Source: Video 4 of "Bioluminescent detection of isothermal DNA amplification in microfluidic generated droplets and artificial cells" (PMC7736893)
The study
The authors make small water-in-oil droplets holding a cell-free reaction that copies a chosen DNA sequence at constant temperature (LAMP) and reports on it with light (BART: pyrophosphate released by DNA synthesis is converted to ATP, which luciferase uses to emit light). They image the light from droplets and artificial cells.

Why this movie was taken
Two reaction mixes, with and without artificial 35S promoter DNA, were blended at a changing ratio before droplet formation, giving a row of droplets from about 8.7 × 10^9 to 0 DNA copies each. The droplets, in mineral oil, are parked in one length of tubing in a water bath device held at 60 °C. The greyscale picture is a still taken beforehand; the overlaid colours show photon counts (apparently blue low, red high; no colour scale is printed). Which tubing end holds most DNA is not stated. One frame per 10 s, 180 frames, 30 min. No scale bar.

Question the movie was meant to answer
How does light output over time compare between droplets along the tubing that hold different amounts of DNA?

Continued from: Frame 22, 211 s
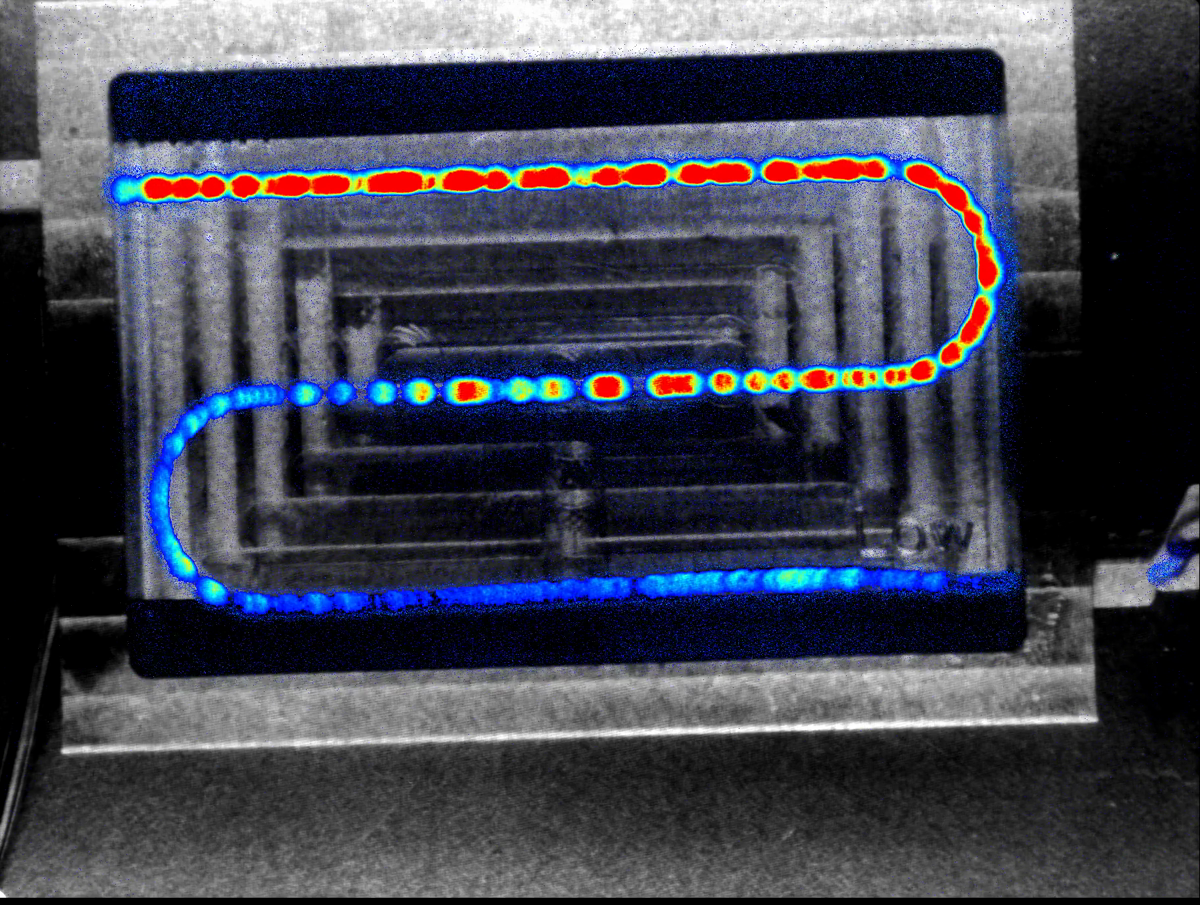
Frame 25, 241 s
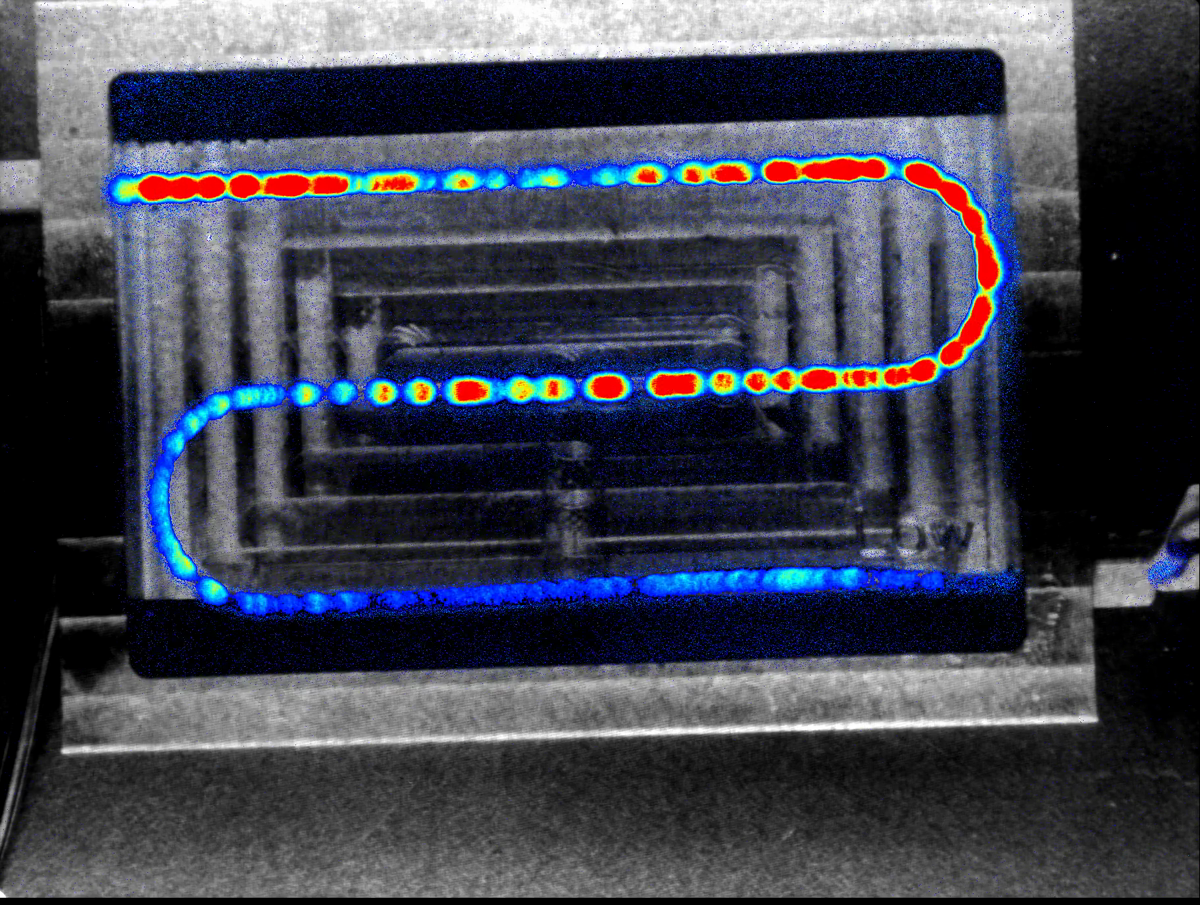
Droplets midway along the outer run have passed their BART peak, the first clear rise and fall in the row. They leave the top of the count range after 221 s and fall to about a third of it by 241 s, with most of the loss in the last 10 s. The collapse spreads both ways, toward the tubing end and the first bend. So fast a drop, far quicker than the earlier background fade, fits the known BART switch-off: once APS runs out, pyrophosphate from continuing DNA synthesis can no longer become ATP and instead accumulates and inhibits luciferase (PMC2994769). Lost light therefore need not mean that copying has stopped.

The first bend stays bright and the middle run keeps brightening, including a weak droplet toward the second bend, so amplification there is probably less advanced. The second bend and far run stay low. This delay fits falling template along the row.

The droplets nearest the outer end have not collapsed, however, so timing does not simply follow position from that end. They may be cooler there, or the richest droplets may lie further in.

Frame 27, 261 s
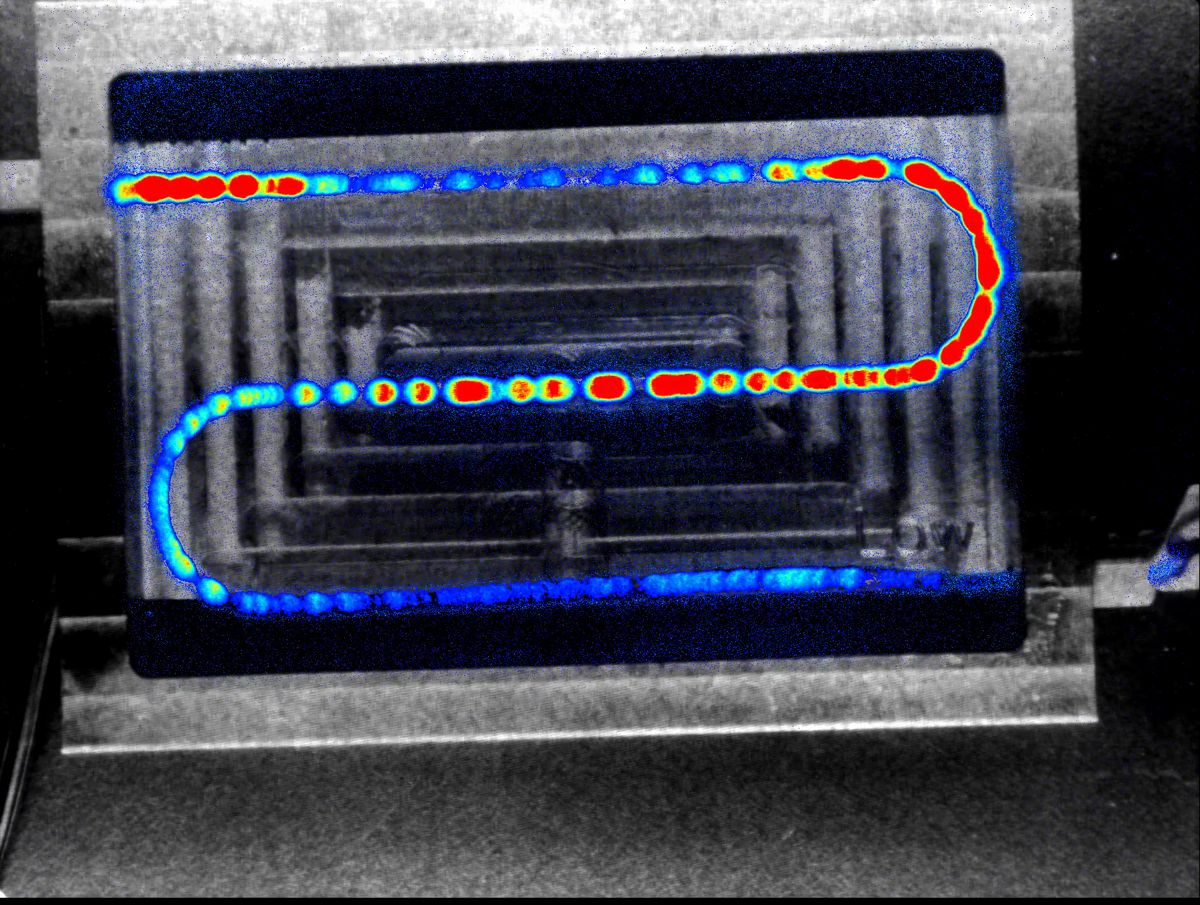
The shutdown of light is passing from droplet to droplet along the outer run. Droplets on either side of the first collapsed group lose most of their output within 10 to 20 s, leaving bright reactors only near the tubing end and the first bend. Those that fell first now dim more slowly towards a weak residual glow. Oil separates the droplets, so this wave probably reflects reactors reaching the same late stage at different times, not a signal spreading between them.

Meanwhile the middle run holds or gains output towards the second bend, and the upper part of that bend begins to brighten modestly, reversing its earlier fade. Pyrophosphate-derived ATP is probably now building up there, as expected for delayed amplification with less template. The far run remains low.

A steady template gradient alone should send collapse one way. Its spread in both directions suggests that cooler tubing near the device edges also delays reactions, though an uneven blend remains possible.

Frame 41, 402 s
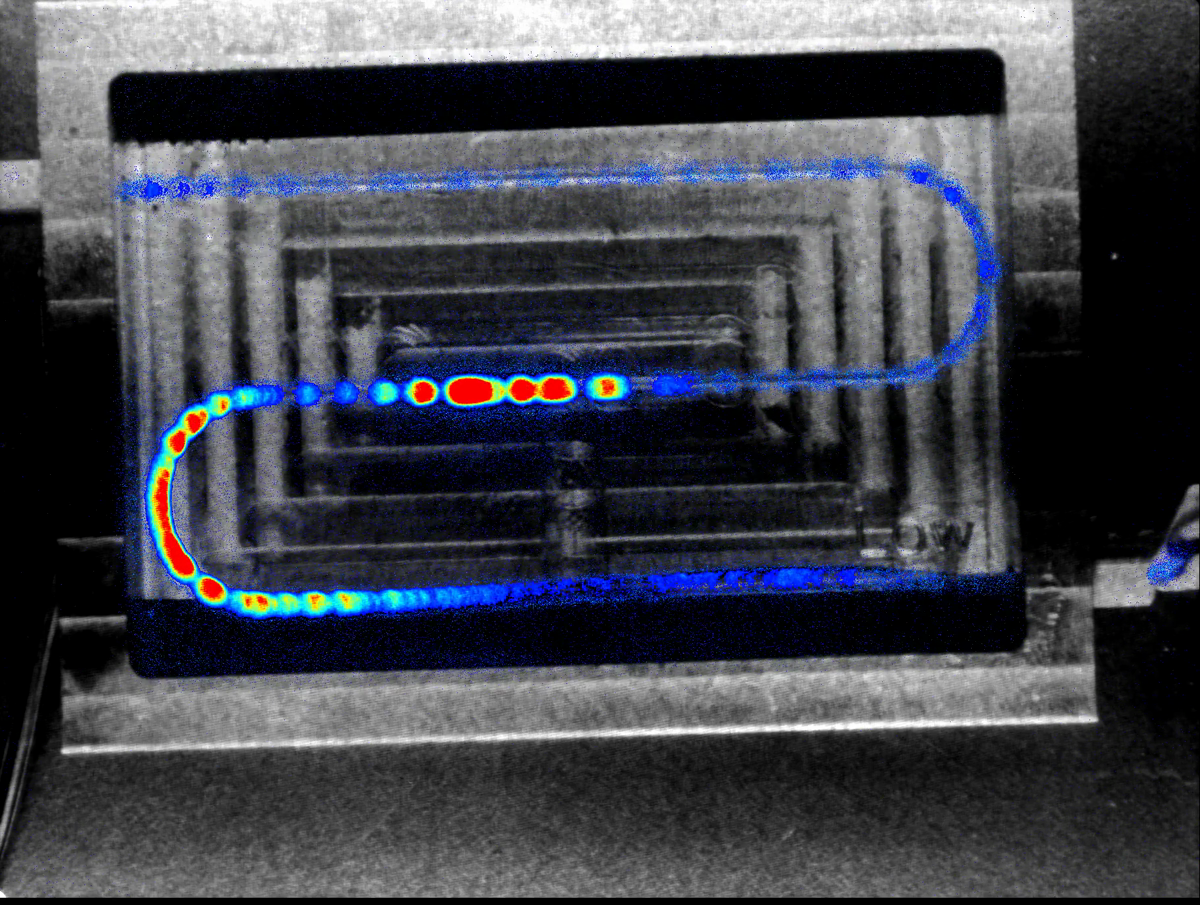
Amplification is now working its way down the template gradient. All outer-run droplets and the first bend have gone through their BART peak, as has the middle run up to near its centre. Most of the second bend has climbed to the top of the count range, while its entrance is already fading, and the rise extends into the start of the far run. Droplets near "Low" stay at background, which strengthens the reading of that end as DNA-poor.

Spent outer-run droplets are now dimmer than these unamplified ones. Losing the DNA-driven ATP supply alone would not require that; in other BART work, amplified reactions likewise end below template-free ones because free pyrophosphate inhibits luciferase (PMC2994769).

Position still does not fully set the order. The stretch just past the first bend loses its light at about 280 s, before the bend itself and the tubing end (about 310 to 320 s), as cooler device edges would predict. But several middle-run droplets near the second bend collapse after about 360 s, before the central ones, which remain bright, and edge cooling cannot explain that. Reaction volume hardly altered BART timing elsewhere (PMC2994769), so uneven blending or local heating is more likely.

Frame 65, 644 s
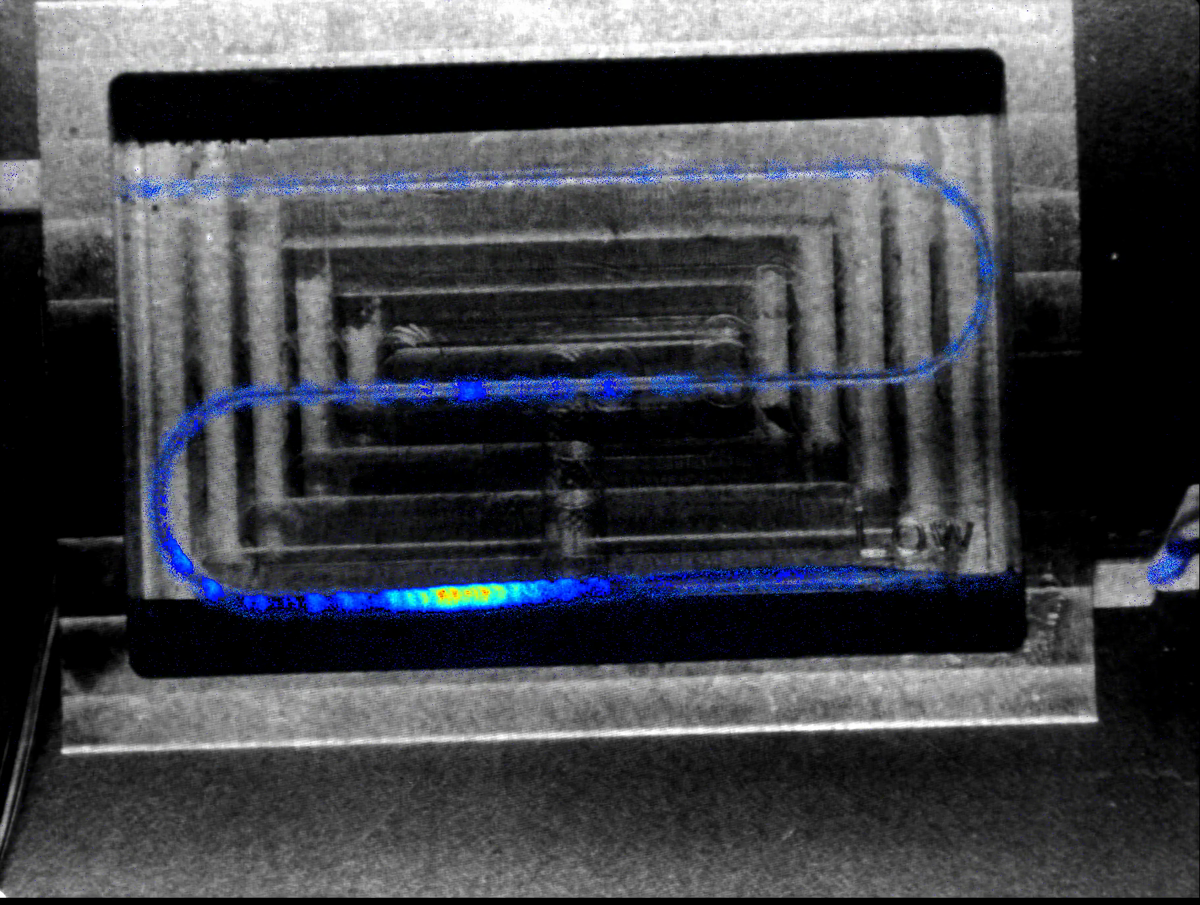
Amplification has moved on towards the DNA-poor end. The central middle-run droplets, the whole second bend and the first stretch after it have spent their BART peaks, collapsing from the top of the count range by about 563 s, so strong ATP production is now confined to the early part of the far run. Over the next 80 s this active group shifts about four droplets towards "Low": those on the bend side fade as those ahead brighten. This one-way order, running inward from the device edge, fits falling template and is hard to explain by edge cooling.

The front now advances slowly, whereas the collapse crossed the whole outer run in about 80 s. LAMP delay scales roughly with the logarithm of copy number, so a roughly linear blend should stretch delays near zero DNA.

Peaks here are also weaker, barely reaching the top counts, probably because amplification is slower or heat has reduced luciferase activity; smaller droplets could contribute. Droplets nearest "Low" remain faint and show no peak.

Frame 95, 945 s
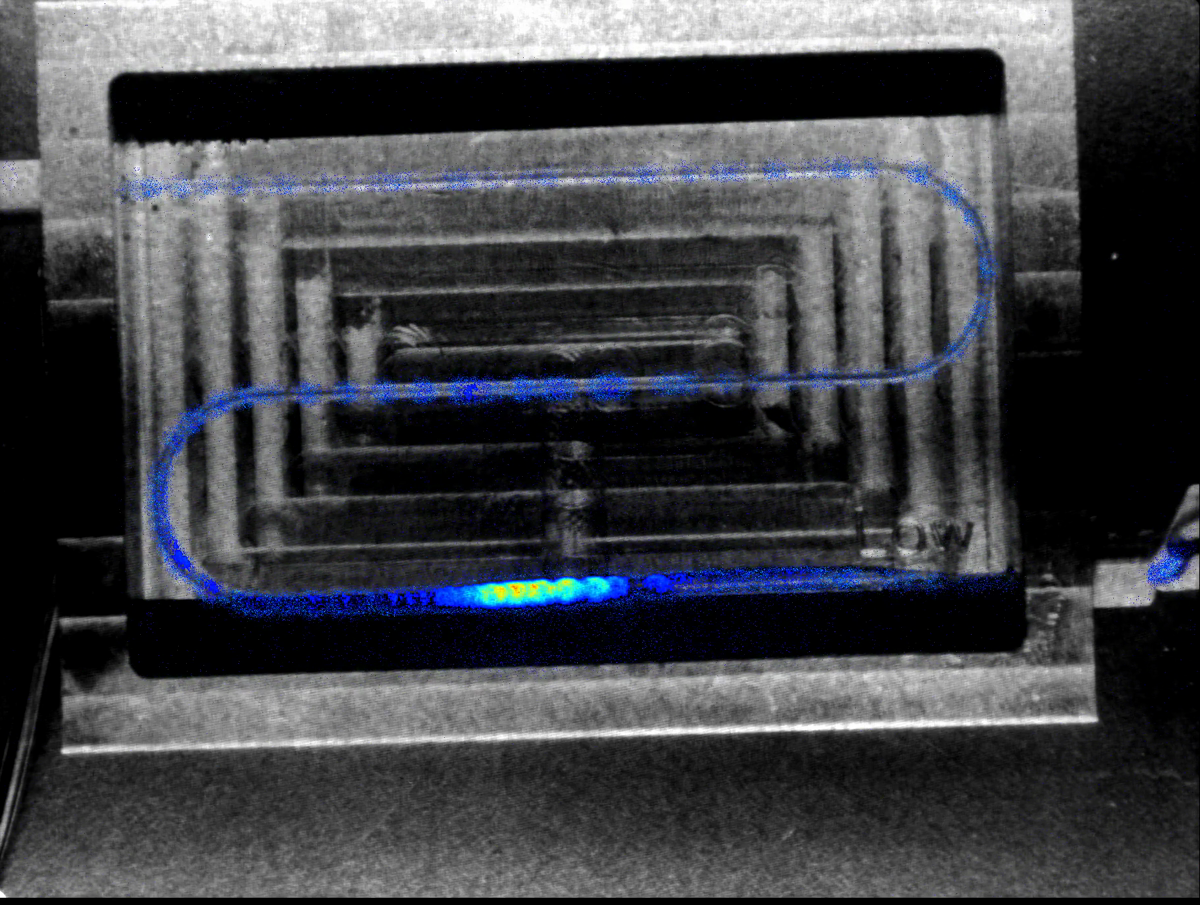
The amplification front has slowed about fourfold, probably because it has reached droplets with very few template copies. Over these 300 s, droplets on the bend side of the active group lose their light and the strongest output moves about four droplets towards "Low", a shift that took about 80 s before. The faint leading edge gains only about a droplet, plus one weak, isolated reactor just ahead. In the last 80 s the strongest droplets slip slightly and those ahead strengthen, so the one-way order persists.

These reactors behave differently from the outer run: they take two to three minutes or more to fade, against 20 to 40 s there. A lower copy number should mainly delay a LAMP peak, so the log-scaling explanation at 644 s does not cover this broadening. DNA synthesis is probably slower here, releasing pyrophosphate gradually enough for APS to keep converting it to ATP; ageing enzymes or cooler tubing could contribute. Broad peaks without a sharp switch-off have also been taken as a sign of non-specific amplification (PMC2994769).

Beyond the isolated droplet, the stretch towards "Low" shows only faint background, as expected of template-free droplets, although very late amplification remains possible. Spent droplets elsewhere dim slightly and none refires.

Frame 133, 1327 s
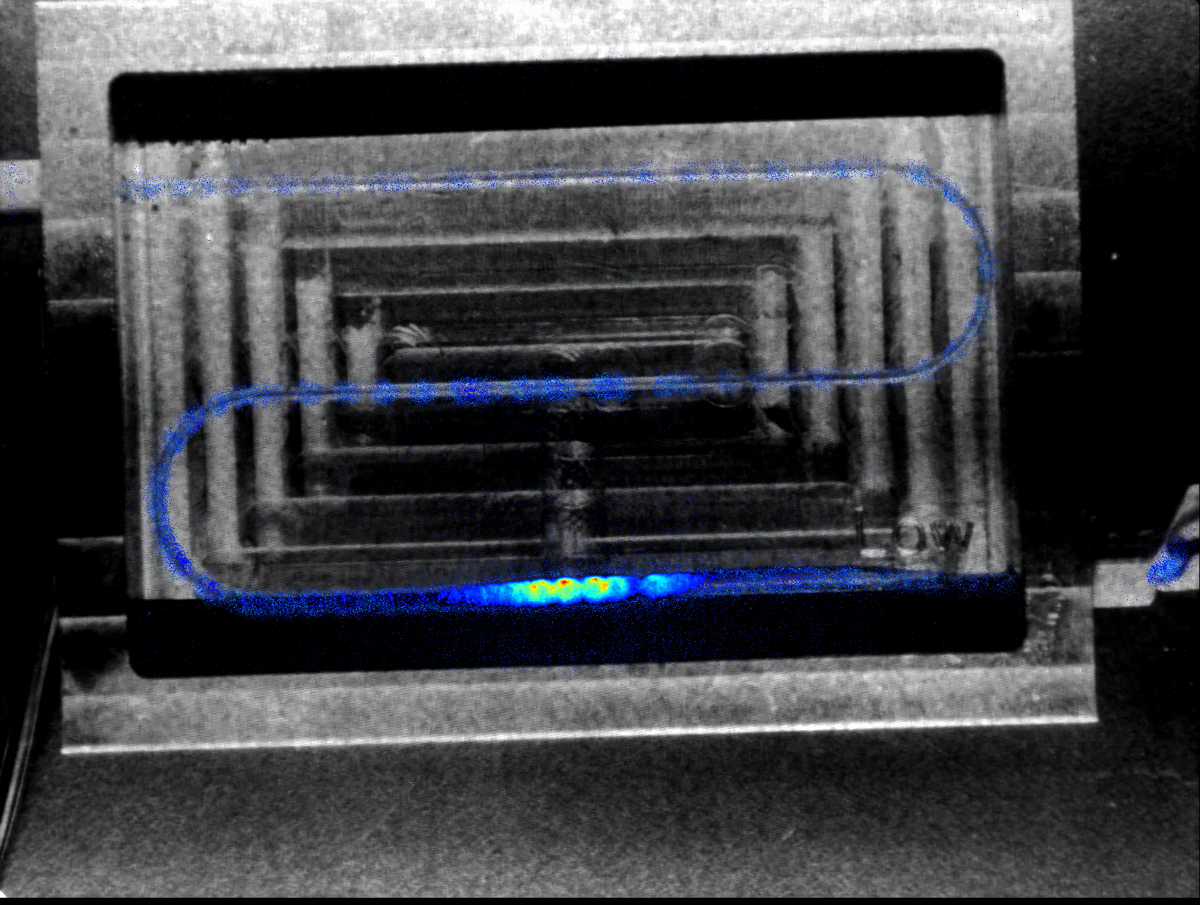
Amplification is still creeping towards the DNA-poor end, but only by about one or two droplets in more than six minutes. Reactors on the bend side have lost much of their output, while those ahead have brightened and now hold the strongest light. The isolated droplet at the leading edge has risen from barely above background to a clear signal, so it is probably making its own ATP supply by late DNA synthesis. The fainter glow just past it could be another late reactor or scattered light. Over the last 80 s the group is nearly steady.

Luciferase still reaches high counts after 22 min at 60 °C, which weakens my 644 s suggestion that heat loss explains the weaker peaks. Slow pyrophosphate release, with supply and use nearly balanced, better fits droplets that stay lit.

The orderly advance also questions my 945 s "very few copies": single-copy chance should make firing patchier. Non-specific priming remains possible. Droplets nearest "Low" stay at background.

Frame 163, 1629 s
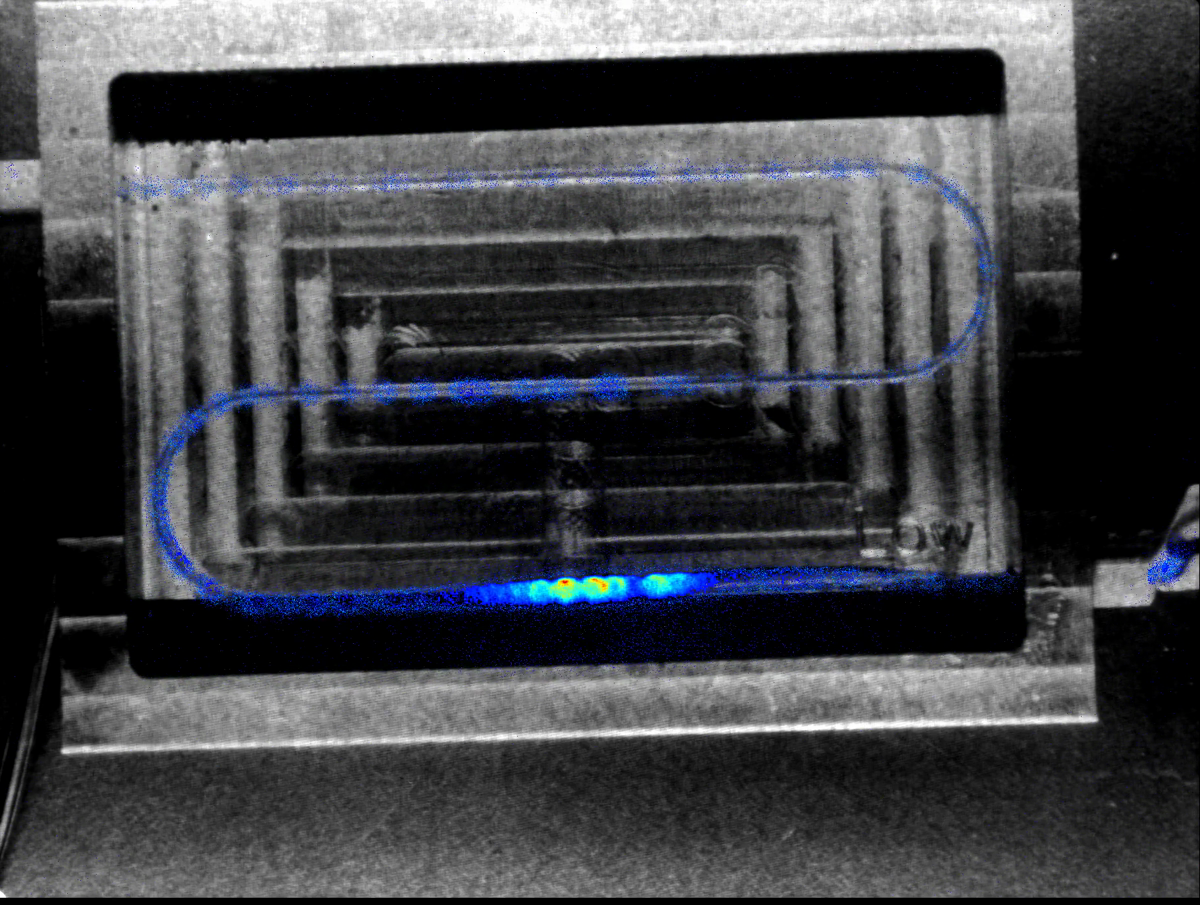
DNA amplification has almost stopped spreading, and the last active reactors are slowly trading places in output. Over these five minutes, the droplet on the bend side of the group loses about half its signal, the two central reactors stay high, and the once-isolated leading droplet brightens by about half. Its continued rise needs ATP supply to exceed use or luciferase to become more active, so late DNA synthesis there remains likely. The faint glow just past it rises in step, so it may be scattered light, and no new reactor clearly fires ahead. Over the last 80 s the same exchange continues gently.

Sustained light alone does not prove ongoing synthesis, as I leaned towards at 1327 s: luciferase could also be slowly spending ATP already made. In either case, pyrophosphate has probably not reached the inhibitory level suspected in the outer run, where light collapsed in 20 to 40 s. Elsewhere, extra APS likewise gives broad peaks that do not switch off (PMC2994769).

Droplets nearest "Low" remain at background after 27 min, consistent with no template, although amplification too slow or late to detect remains possible.

